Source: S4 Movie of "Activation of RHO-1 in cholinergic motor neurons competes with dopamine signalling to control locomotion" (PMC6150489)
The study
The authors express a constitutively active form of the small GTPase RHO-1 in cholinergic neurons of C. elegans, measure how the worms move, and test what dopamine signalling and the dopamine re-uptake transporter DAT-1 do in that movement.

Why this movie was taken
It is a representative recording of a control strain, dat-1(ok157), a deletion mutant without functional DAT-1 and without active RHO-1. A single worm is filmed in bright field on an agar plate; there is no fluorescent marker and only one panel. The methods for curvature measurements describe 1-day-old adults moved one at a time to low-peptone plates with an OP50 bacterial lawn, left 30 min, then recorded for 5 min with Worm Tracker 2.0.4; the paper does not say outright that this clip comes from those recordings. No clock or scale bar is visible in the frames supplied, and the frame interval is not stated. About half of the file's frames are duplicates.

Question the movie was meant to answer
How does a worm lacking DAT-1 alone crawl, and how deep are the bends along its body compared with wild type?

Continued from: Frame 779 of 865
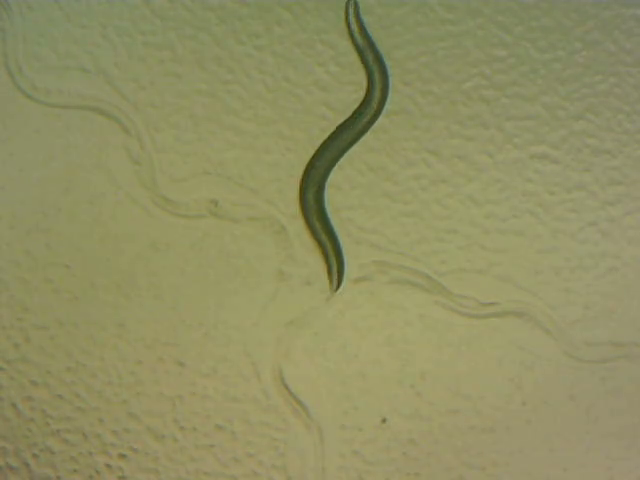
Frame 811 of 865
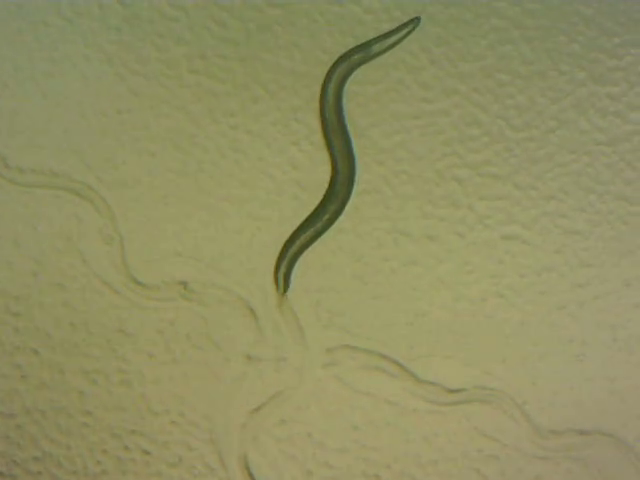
The mutant's forward circuit adds about another half undulation without stalling. Head muscles have changed sides: the nose swings from near the line of travel well to one side, then straightens with no countercurve yet. This lays down a fresh anterior bend, clearly sharper than the one now at mid-body. The bend that had been in the posterior third is running off the tail.

Measured against the old groove, the tail gains just under a quarter of a body length while the older bends hold their places, so B-type relay and grip on the agar probably remain good.

The tail has now left the old groove, leaving its own track on the far side. In other work, dopamine neurons in the head (CEP, ADE) and posterior body (PDE) are mechanosensory. This full crossing produced no lasting slowing, even though DAT-1 loss should prolong any dopamine signal; the groove may simply be a weak stimulus. Bends remain moderate, unranked against wild type.

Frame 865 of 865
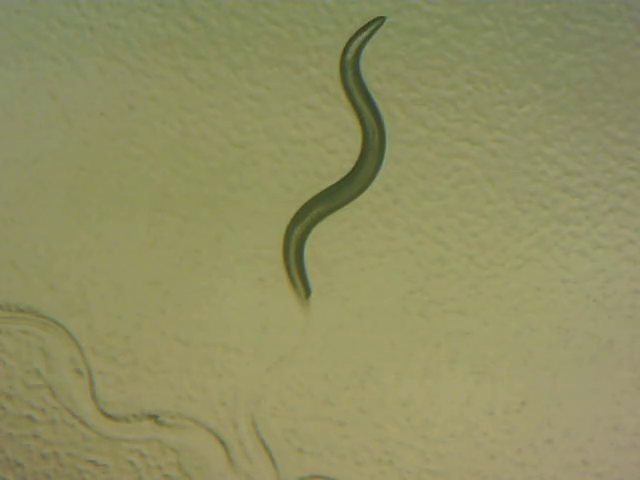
The mutant's forward circuit ends the movie still in rhythm, completing most of an undulation cycle without a pause. The missing countercurve now forms: the nose swings across the line of travel to the other side, then turns back, so head muscles exchange roles twice.

Against a fixed mark on the old groove, the tail gains about 0.4 of a body length, matching the earlier pace per frame. The former anterior bend stays at nearly the same spot on the agar and ends in the posterior third still well curved, while the former mid-body bend runs off the tail. The new mid-body bend is deeper than the one it replaces, again probably reflecting stronger head drive copied along B-type neurons.

Across this movie, DAT-1 loss alone leaves coordinated crawling in both directions, with one stall, one reversal and a halting restart lasting about one undulation, but no paralysis. Bend depth varies between cycles around a moderate level, so any small effect of prolonged dopamine signalling requires averaged wild-type curvature.

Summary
In this dat-1 mutant, alternating dorsal and ventral muscle contraction travels along the body and pushes against the groove in the agar. Cholinergic motor neurons probably excite one side while GABA neurons relax the other, with B-type neurons relaying bends during forward crawling; none of these cells is visible. No clock is shown, so times are frame numbers. From 1 to about 420 the worm crawled forward steadily, gaining about one wavelength, or half a body length, per cycle of roughly 64 frames, with little slip. One deep head swing (about 205–233) passed along the body, and later bends returned to moderate depth (293). Pace fell before the head met an old groove (420–449), the trunk stopped (467–499), and forward crawling restarted with a brief slip and a sharp hook in the rear body (about 503). The worm then reversed by about 0.4–0.5 body length (541–585), rested, and restarted haltingly, with another stop at the groove's edge (645–659). A deep head swing followed and shifted its course by roughly 35 degrees. From about 687 to 865 it crossed the groove and regained its earlier cadence. It was never paralysed, coiled or limp, although losing DAT-1 should prolong dopamine signalling.

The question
Mostly for this animal, not for the strain. This worm without DAT-1 crawls with coordinated, head-to-tail waves and small slip (1–420, 687–865). It can also reverse (541–585) and resume forward movement. Its bends are moderate along the whole body but vary: most turn the body through about 45–65 degrees, with deeper ones near 80 degrees (laid down around 205, 665 and 830). Against the study's separate wild-type movie, mean curvature scaled to body length is about 17% lower before the stall (3.4 against 4.0) and about 5% lower afterwards (3.8). The same measure gives 5.6 in the study's movie of a dat-1 worm with active RHO-1, so it does detect exaggerated bending. Losing DAT-1 alone therefore gives no deep bending here, and perhaps slightly shallower bends. With one worm per strain, and depth changing within this worm by a similar amount, the small difference cannot be assigned to DAT-1. Other work reports slowed crawling on solid medium in dat-1 mutants (PMC6513266); with no known frame interval, speed cannot be compared here.

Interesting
1. The head turned while the trunk barely moved (about 485–499, 611–659). The head rhythm may run before forward drive engages the trunk. The observation is fairly sure; the mechanism is a guess. Imaging calcium in SMD, AVB and B-type neurons during pauses would test it.

2. The stall, the reversal and the last stop all came with the nose at or near the old groove, yet slowing began before the first contact, the rest after the reversal (593–611) came with the head clear of it, and the trunk later crossed without a pause (687–811). Head touch may prolong pauses that start spontaneously, or this is chance; the wild-type movie also contains a pause. Confidence is low. Repeated crossings of standard grooves by wild type, dat-1 and dopamine-deficient cat-2 worms would separate these.

3. Deep and shallow bends largely kept their depth as they travelled: deep head bends stayed deep past mid-body, losing only about a tenth of their turning angle. Head drive may set amplitude, with the trunk copying it. Confidence is moderate, because the agar groove could also preserve shape. Curvature maps on agars of different stiffness, with optogenetic changes to head bending, would test how much is neural relay.

